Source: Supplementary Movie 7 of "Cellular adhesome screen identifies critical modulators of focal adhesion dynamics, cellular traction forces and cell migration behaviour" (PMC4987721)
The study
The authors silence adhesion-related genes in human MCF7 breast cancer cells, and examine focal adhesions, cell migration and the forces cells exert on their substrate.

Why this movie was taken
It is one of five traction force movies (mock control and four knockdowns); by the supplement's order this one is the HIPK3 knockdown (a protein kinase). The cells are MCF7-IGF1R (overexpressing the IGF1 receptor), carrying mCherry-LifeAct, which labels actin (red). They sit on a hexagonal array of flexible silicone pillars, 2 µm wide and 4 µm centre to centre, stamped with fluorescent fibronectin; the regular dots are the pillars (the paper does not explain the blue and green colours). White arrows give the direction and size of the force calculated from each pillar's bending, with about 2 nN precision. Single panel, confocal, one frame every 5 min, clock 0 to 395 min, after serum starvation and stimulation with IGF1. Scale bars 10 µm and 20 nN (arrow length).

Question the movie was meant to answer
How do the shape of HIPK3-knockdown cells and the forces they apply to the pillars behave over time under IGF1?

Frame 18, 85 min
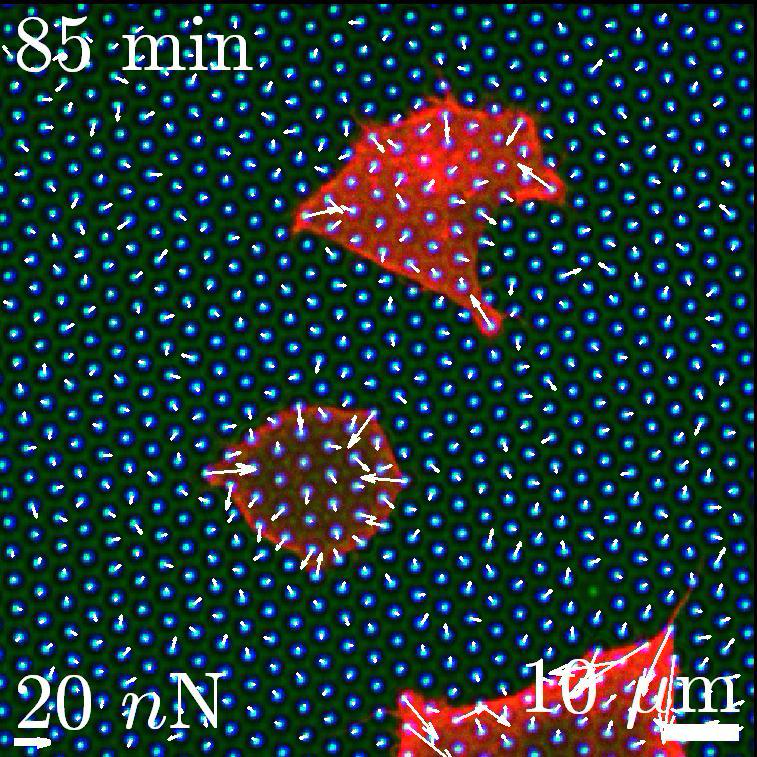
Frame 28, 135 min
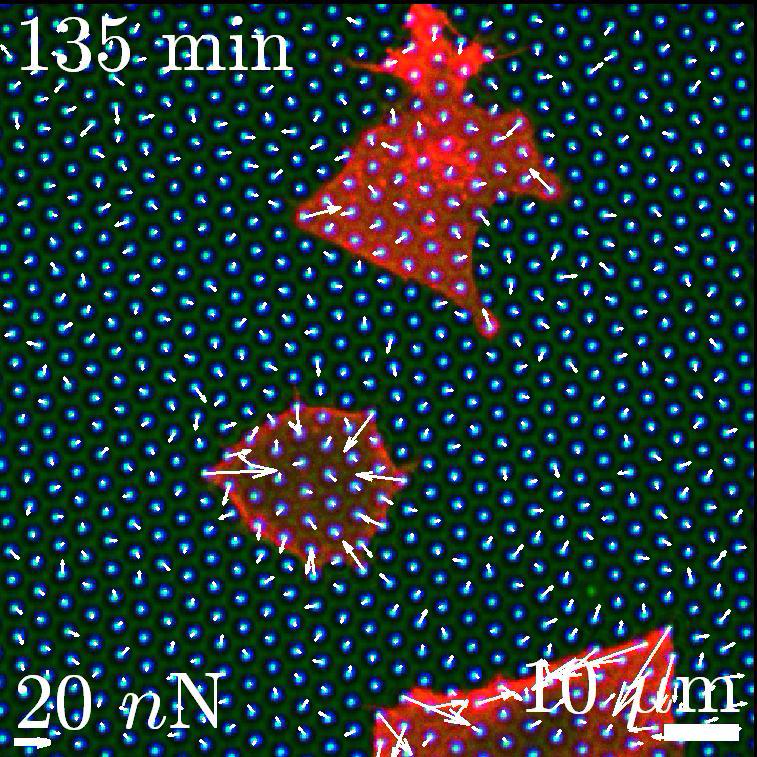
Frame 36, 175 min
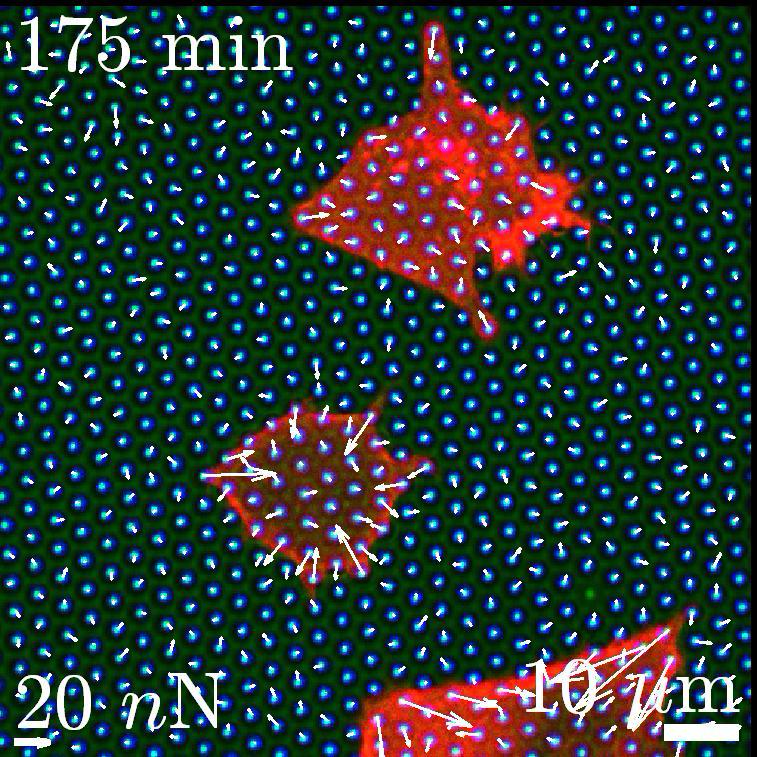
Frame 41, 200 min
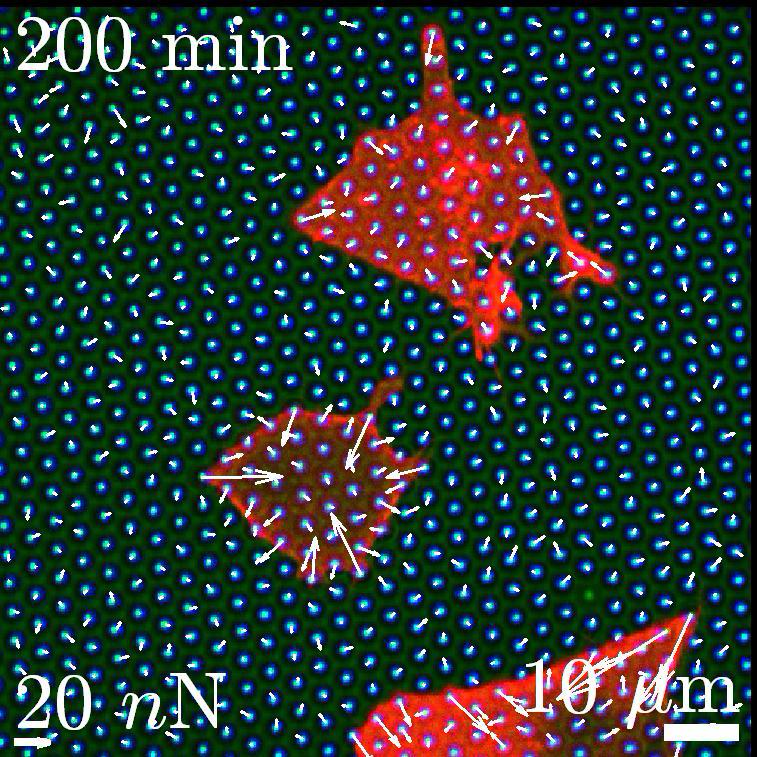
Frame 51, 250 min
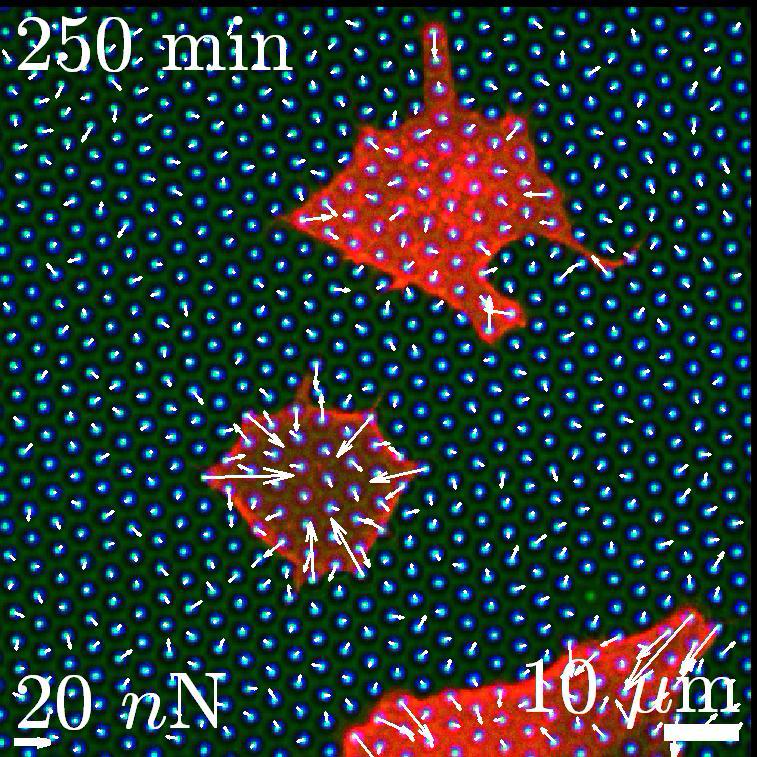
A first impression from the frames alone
An actin-rich zone crosses the cell body while the cell stays anchored. Seen: a granular LifeAct-bright zone lies beneath the top edge at 85-175 min, near mid-body by about 270-300 min, and in the lower right by 315-395 min, when the upper body has become dim. By eye it shifts about three pillar spacings (very roughly 10-13 µm) over five hours, while the left corner and outline centre hardly move. The notes do not describe it. Inference: the nucleus and thick cell body, or a cortical or perinuclear actin network, may relocate inside a fixed adhesive footprint, so 'no migration' of the outline could hide internal repolarisation. The zone is near the top while the top arm is most active and low when the lower arm bursts at 320-330 min. Alternatives are drifting focal tilt and uneven cell thickness.

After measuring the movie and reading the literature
Actin-rich patch crosses a cell holding its place
In one breast cancer cell treated to silence HIPK3, a speckled actin-rich patch moved about 10 micrometres from the top of the cell to its lower right over roughly four hours while the cell kept its old footprint, mostly after the cell had spread new area on that side.

In one of the two HIPK3-knockdown cells wholly in view, the first reader's observation holds. A compact speckled LifeAct-bright patch lies under the top edge until ~170 min, slides along the right side of the cell body and ends in the lower right. Inside a fixed footprint the brightest fifth moves 10.3 um; other settings give 6-11.5 um. The proposed intensity-weighted centroid moves only 0.8 um, because most cytoplasm is uniform.

Artefacts do not explain it. In the neighbouring cell's interior the same measure gives -0.4 um in y, and it recovers 4.2-6.8 um of a 5.6 um synthetic move injected there. An earlier version of this control, with the bright rim included, failed; I report both. The neighbour's gradient varies independently (r = -0.06), and lattice drift is at most ~0.6 um.

It has no clean repeat in four other traction movies. The TPM1 cell has a similar patch that stays within ~2 um; the mock cell has a central cluster but reshapes too much to decide; the other two are dominated by rim actin.

The interpretation is only partly supported. There is no nuclear, organelle or volume marker, so what the patch is cannot be tested. 'Anchored' is true of the left corner and old edges, but the cell grew by about a quarter and its lower-right area doubled. That suggests an ordinary reading: the cell fills its lower-right concavity in one step (midpoint 184 min), and the intensity gradient (212 min) and patch (249 min) follow. Against a causal link, the changes correlate at 0.22 at best, without a clear lag; one step in one cell cannot show cause. The suggested pairing with the arms is weak.

Perinuclear or endomembrane-associated actin is my preferred reading; a thick cell body is the main rival, and granularity failing to follow the patch leaves it open. Speckles change too fast to follow one by one.

The paper does not report it in what I read. It calls these knockdown cells largely unresponsive, shows this field only to 120 min, before the move, and plots only force, in Figures 6 and S5. Reorientation of the interior toward new protrusions is established, with trafficking following by ~19 min in RPE1 cells, and slow perinuclear LifeAct patches are known in MET-driven cells. Verdict: a real movement in one cell, most likely ordinary internal repolarisation, with no evidence that HIPK3 matters.

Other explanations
1. Thick cell body or nucleus shifts and brightness only reports thickness (~28%). For: 0.75 NA air lens, so thick section (inference); granularity does not track the patch. Against: patch looks granular; dim ovals by eye in RAC2 and PPP1R12B cells suggest nuclear areas are dim.
2. Actin loss at the top and gain at the bottom without a moving object (~12%). For: texture correlation falls 0.34, 0.29, 0.24, 0.14 at 5, 10, 20, 40 min. Against: intermediate positions occupied.
3. Drifting focal tilt or illumination (<3%). Against: lower-cell interior is static in y (-0.4 um) by a measure that recovers an injected move; its gradient varies independently (r = -0.06).
4. Bleaching, display scaling, saturation (<2%): within-cell ranking is immune to frame scaling; 1-4% of footprint pixels saturate.
5. Mitochondrial interphase actin wave (<3%): published ~3.7 um/min; here ~10 um over hours.

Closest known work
Nearest: PMC8963884 (opened by keyword): migrating RPE1 cells; Nucleus-Golgi axis aligns with protrusion, trafficking follows protrusion by 19 +/- 11 min, Cdc42 activation reorients the axis. Same: interior reorients after protrusion. Differs: labelled organelles, not actin. Left as new: only that a LifeAct-rich patch makes such a shift in one weakly motile, HIPK3-siRNA MCF7 cell.
PMC10576810 (opened by keyword): steadily moving perinuclear mCherry-LifeAct patches in MET-hyperactive colorectal cells. Differs: apical patches; no crossing of a fixed footprint in the passages read.
PMC4802043 (opened by keyword): centrosome-associated F-actin in lymphocytes; there F-actin drops as the centrosome polarises.
PMC11076292 (opened by keyword): mitochondrial actin wave, far faster.
The HIPK3 search returned only the source as a HIPK3 study.

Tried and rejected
Whole-body mask: noisy, arms enter; replaced by fixed footprint. Green and blue channels as nuclear/thickness proxies: correlation with red change -0.25 and 0.21, no nucleus located. Granularity as marker: no trend. First injected-spot control, rim included, first versus last ten frames: failed, 0.0 um; repeated with interior mask and matching windows: worked. Lag of area versus zone: no clear peak. Intensity-weighted centroid: only 0.83 um. Movie 2 DIC: looked at, not measured.

